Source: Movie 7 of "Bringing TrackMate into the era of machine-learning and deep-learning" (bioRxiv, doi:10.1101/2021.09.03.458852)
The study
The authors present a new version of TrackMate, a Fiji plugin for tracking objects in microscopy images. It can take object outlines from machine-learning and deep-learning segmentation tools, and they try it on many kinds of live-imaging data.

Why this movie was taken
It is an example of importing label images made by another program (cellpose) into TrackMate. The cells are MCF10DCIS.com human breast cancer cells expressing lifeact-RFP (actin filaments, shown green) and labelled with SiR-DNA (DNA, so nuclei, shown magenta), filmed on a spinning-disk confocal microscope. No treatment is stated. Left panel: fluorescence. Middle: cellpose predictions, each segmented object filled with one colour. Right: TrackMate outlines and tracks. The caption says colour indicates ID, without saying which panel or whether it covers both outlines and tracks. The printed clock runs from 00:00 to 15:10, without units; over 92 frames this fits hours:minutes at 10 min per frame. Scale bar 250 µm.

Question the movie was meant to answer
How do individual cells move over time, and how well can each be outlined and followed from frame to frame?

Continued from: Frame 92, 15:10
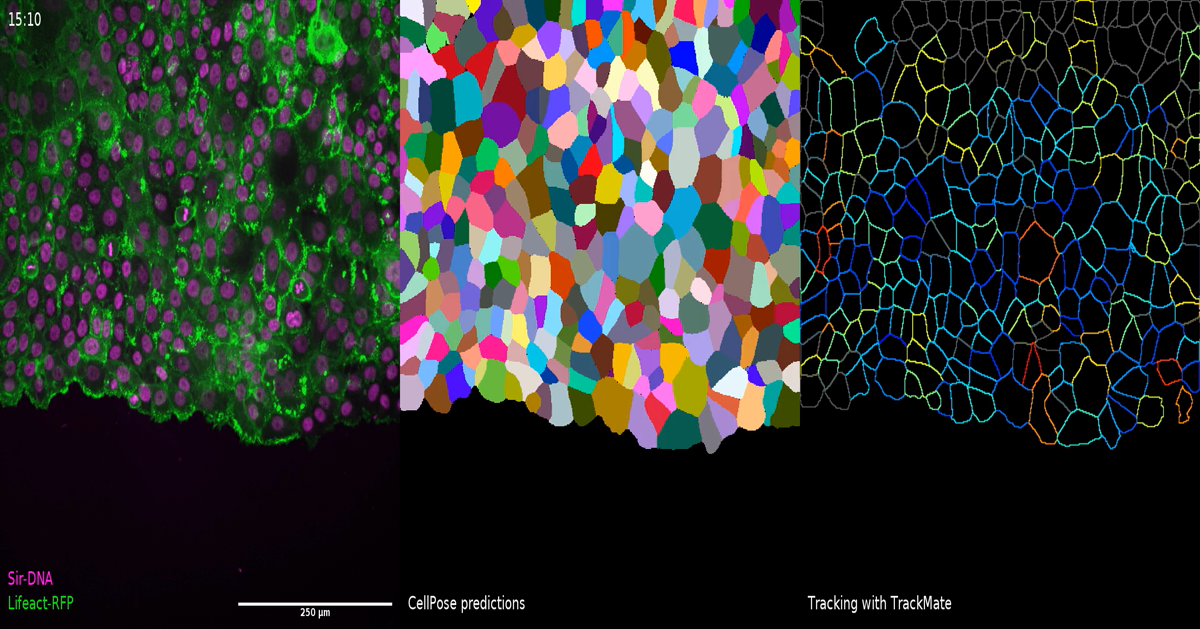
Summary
MCF10DCIS.com cells migrate as a cohesive sheet, with lifeact-rich edge cells probably crawling into free space while junctions keep the rows behind connected. Between 00:00 and 15:10 the front advances roughly eight to ten nuclear diameters, varying along the margin, without opening lasting tears. Many rows behind the edge move with it from the start; the deepest rows behind the second bulge hardly move in the first two hours but keep pace with the edge from 06:00 to 08:00 onward, so towing by the edge cells is unlikely to explain all motion. The first cleft fills between 02:00 and about 03:10 as one wall cell crosses and spreads over it. That cell rounds up for mitosis around 06:00, its margin withdraws, and its daughters respread by 07:30, reshaping a second notch that catches up by 12:40. Leadership passes from the first bulge to the second between 08:00 and 10:00; the second's tip alternates between pointed and blunt, then flattens as the flanks gain. Cells divide throughout, at the edge and deep inside: several can be followed from a DNA bar to two daughters within the closed sheet, for example at 02:00, 06:10, 11:40 and 14:40.

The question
The movie answers this partly. Tracks run mostly forward into the gap, near the edge from the start and, by 10:00, also deep behind the second bulge; many deep tracks are short and winding at 00:00, and some remain so behind the first bulge. Tracks shorten by 12:40 and vanish at 15:10, so they seem to show future positions. Cellpose outlines most cells in the tiled sheet, including crowded regions. It is less reliable at the edge, where masks merge, in the lifeact-poor patch at 14:10, and in the gap, where debris counts as cells. Divisions are visible by eye in the fluorescence, but the movie does not show whether the tracks link mothers to daughters. Without manual ground truth or linking errors, accuracy cannot be judged.

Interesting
First, lifeact brightens along many borders, most clearly from about 07:00 to the end and more on the second bulge's side, while SiR-DNA does not brighten. Junctional actin and tension may be rising. I am fairly sure of the brightening but unsure of its cause, since reporter level, focus or the arrival of brighter cells could contribute. Phalloidin and phospho-myosin staining, plus laser cutting of borders, would test this.

Second, leadership alternates, and an edge cell's mitosis coincides with local retreat. Leader behaviour may be a temporary state set by local crawling, cell cycle and neighbours; in other epithelia, followers pull on future leaders before they protrude [PMC6110746]. The retreat is clear in one cell, but merged masks hide individual leaders. Mosaic labelling, traction-force microscopy and blocking mitotic entry would help.

Third, late on, cells behind the first bulge are somewhat more crowded and move about half as far as those behind the second, at every depth. Crowding may limit movement, or slow movement may cause crowding; my confidence is high for the speed difference and low for the cause. Varying seeding density, blocking division and mapping velocity against density could separate these.

